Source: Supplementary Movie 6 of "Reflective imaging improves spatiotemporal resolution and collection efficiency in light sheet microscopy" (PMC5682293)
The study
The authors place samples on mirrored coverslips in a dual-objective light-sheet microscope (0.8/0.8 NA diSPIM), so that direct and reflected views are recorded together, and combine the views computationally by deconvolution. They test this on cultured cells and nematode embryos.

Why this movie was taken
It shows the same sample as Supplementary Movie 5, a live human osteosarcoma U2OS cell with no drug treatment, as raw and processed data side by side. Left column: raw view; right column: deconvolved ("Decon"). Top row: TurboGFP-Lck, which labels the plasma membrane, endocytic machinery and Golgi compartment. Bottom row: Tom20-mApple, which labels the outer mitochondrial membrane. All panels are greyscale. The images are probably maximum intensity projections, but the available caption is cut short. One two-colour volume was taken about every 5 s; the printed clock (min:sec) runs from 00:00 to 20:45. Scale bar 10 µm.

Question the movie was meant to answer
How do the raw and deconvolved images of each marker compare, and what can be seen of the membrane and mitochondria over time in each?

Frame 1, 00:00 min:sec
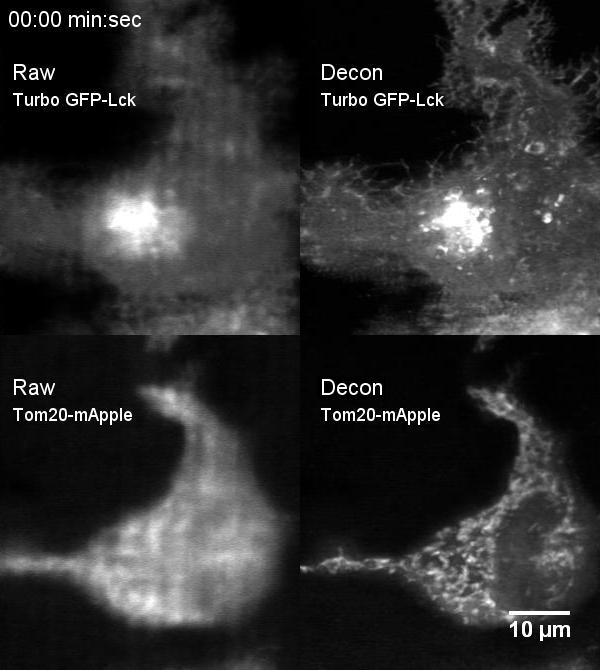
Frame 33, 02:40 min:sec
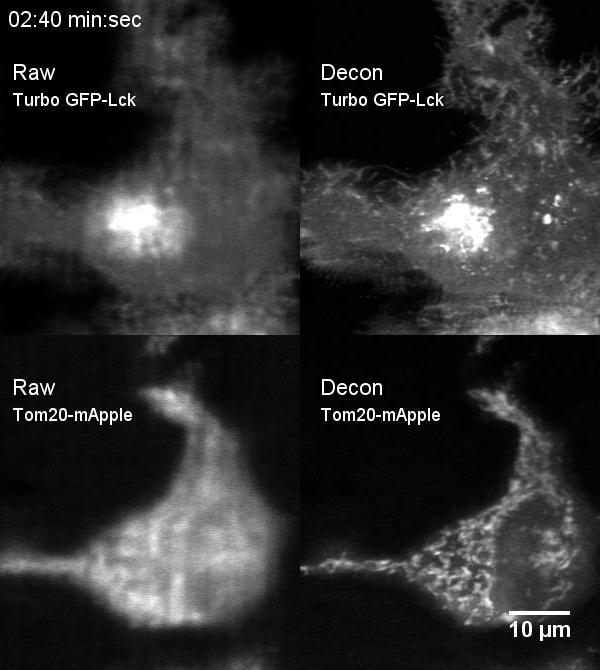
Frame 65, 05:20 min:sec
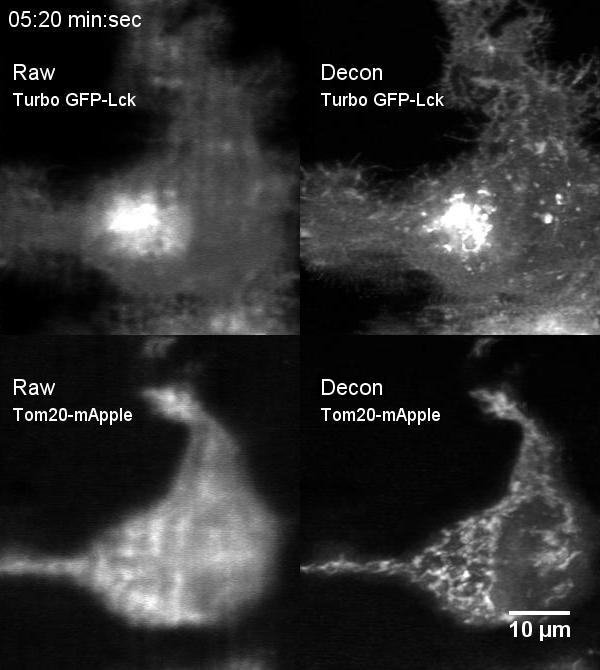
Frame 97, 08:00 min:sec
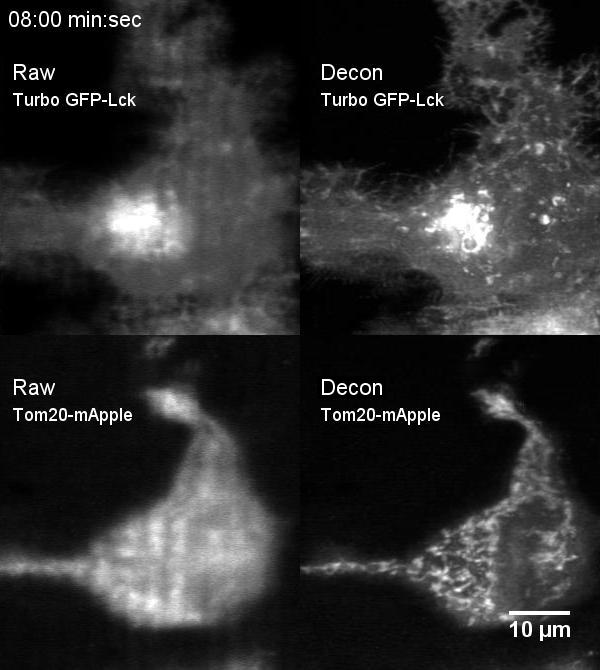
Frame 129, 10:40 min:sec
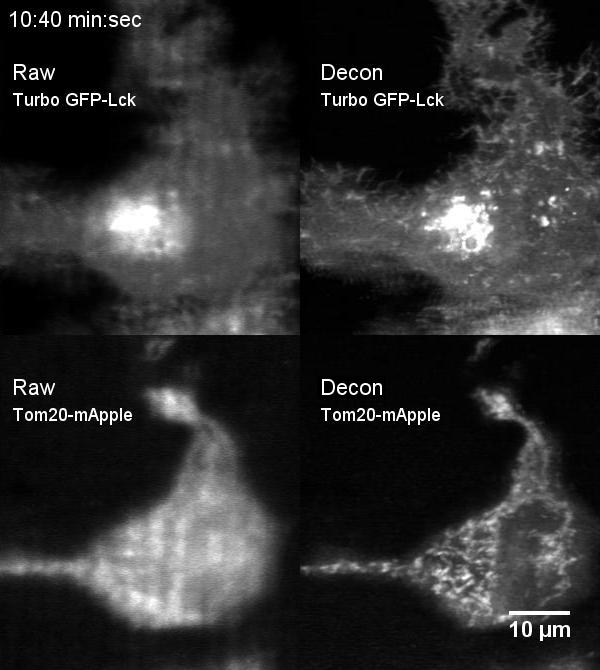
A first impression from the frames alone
Mitochondria bunch at the upper arm's tip while their link to the body thins, but the left arm's file stays continuous. Seen: the tip mitochondria change from an elongated group to a compact knot, mainly by 08:00, and the link narrows until it is a tubule or two wide. The left arm of the same cell keeps a continuous file over the same time, so it acts as an internal comparison and argues against bleaching or whole-cell stress as the only cause. Known: mitochondria travel on microtubules and can be held by actin or adaptor proteins. Inference: net outward transport with capture at the tip, retraction of the arm's core, or loss of microtubules from the link could each do this.

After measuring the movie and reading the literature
One cell arm's neck narrows around its mitochondria
In one arm of one cultured human cancer cell, the bridge of mitochondria between the arm's tip and the cell body thins from about 1.8 to 0.7 micrometres in 25 minutes while a membrane line closes in beside it at the thinnest point, and whether the tip gains mitochondria is not settled because raw and processed images disagree.

Two limits come first. This is one arm of one cell, with no independent repeat: Movie 5 is the same cell and Movie 10 has no comparable arm. And no label for cytosol, actin or microtubules exists, so the cause cannot be tested.

What is seen is clear. The arm begins with a loose group of mitochondria near its tip, joined to the shaft by a broad band. The group becomes a compact knot and the band a thread. In Movie 5's coverslip plane the link narrows from about 1.8 to 0.7 um, half of it by 04:55; it narrows in raw data too, less strongly. Its share of Tom20 signal falls to 0.40-0.46 of the start in deconvolved and 0.52-0.61 in raw data; the left file falls only to 0.86-0.87. That file does not consistently narrow. Bleaching alone does not explain this.

"Bunching" is compaction. Whether the tip gains mitochondria is unresolved: its share rises 11-12% in deconvolved data and falls 10% in raw, whatever background is used, and a band through the knot in Movie 5 holds within 3%. The knot's far end stays put while the shaft's mitochondrial front slides about 2 um bodyward, which argues against strong outward transport.

The membrane channel, which the first reader did not use, suggests the arm's core narrows. Along about 1 um of neck a GFP-Lck line moves in with the mitochondrial edge; the two stay correlated after removing slow trend, r = 0.53-0.77 at four adjacent sites. Farther along, the line could not be followed. A GFP-poor gap opens beside the neck at four of five sites but not at the most proximal one, and not in the left arm. The gap comes later than most thinning, yet line and mitochondrial edge show no consistent leader. So core narrowing is the best reading, at about 65%; loss of microtubules first stays open.

In Fig. 3 and the text and supplement passages I read, the authors show this arm but do not discuss this event; the peer review file holds only an editorial note. The nearest paper I opened, PMC7265309, shows cells retracting protrusions with microtubule loss and contractility. PMC5599611 covers Myo19 and mitochondria at filopodia tips in U2OS cells. What is left as new is small: one two-colour record of membrane and mitochondria closing together in a narrowing neck. It is a real but mostly ordinary shape change.

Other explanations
1) Microtubules or mitochondria leave the neck first and membrane follows (about 17%). For: the gap lags; some sites thin without a trackable line. Against: lead-lag test at 5-frame resolution peaks at 0 or -1 step (25 s) with no consistent leader across four adjacent sites. Half-change times of line/edge: 73/118, 138/123, 143/133, 153/153, so order is unresolved. May coexist with core narrowing.
2) Net outward transport with capture at the tip (about 10%). For: decon tip share +11-12% over three backgrounds. Against: raw -10%, knot band +/-3%, distal end fixed, shaft front bodyward. Small link-to-tip exchange is not excluded: in decon the link lost 1.1 points and the tip gained 0.6. No individual mitochondria could be followed across the link.
3) Folding or rotation in projection (about 5% as sole cause; may add to knot density). Against: link thins in one 0 um plane; 1.1 um tip signal flat, 9.8-10.8. True 3D tracking cannot be run on these movies.
4) Bleaching, focus or deconvolution artefact (about 3%). For: Fig. 3 / Movie 5 mitochondria were bleach-corrected, raw widths shrink less than decon and raw and decon disagree on the tip. Against: link share falls far more than left file or shaft in both.

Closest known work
NEAREST OPENED: PMC7265309 (passages read): dendritic cells retract protrusions with local microtubule loss and actomyosin contractility. Same: one of several protrusions withdraws. Differs: cell type, mechanism tested; mitochondria were not reported in the passages I read. Left as new here: only a two-colour record, in one arm, of membrane line and mitochondria closing together.
PMC5599611 (passages read): Myo19 moves to filopodia tips with mitochondria in stressed U2OS cells, and moves back before retraction. Differs: filopodia, induced stress, active transport.
PMC12313994 (passages read): TRAK2 mRNA targeting scales mitochondrial distribution with protrusion size in endothelial cells. Differs: not neck thinning.
PMC5187409 (opened, methods passage only; abstract): tumour mitochondria at the cortical cytoskeleton.
Abstract only: PMC6874589 (clustered mitochondria in neural stem cell protrusions); PMC11706780 (membrane mechanics and axon beads).
All ten searches used; absence from them is weak evidence of novelty.

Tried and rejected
Net gain at the tip: decon and raw disagree in sign under every background tried. A fixed order (mitochondria first or membrane first): no consistent lead, although the gap itself is late. Extending the membrane-line result beyond about 1 um of neck: tracking failed or locked on another line at other sites. Raw r = 0.88-0.99 between positions is not used as evidence: shared trend, and two of those sites followed the wrong line. Left file as a steady signal reference: it loses 13-14%. Tracking mitochondria across the link: no clear tracks. Global shift: zero, but crop held printed text. First script failed.

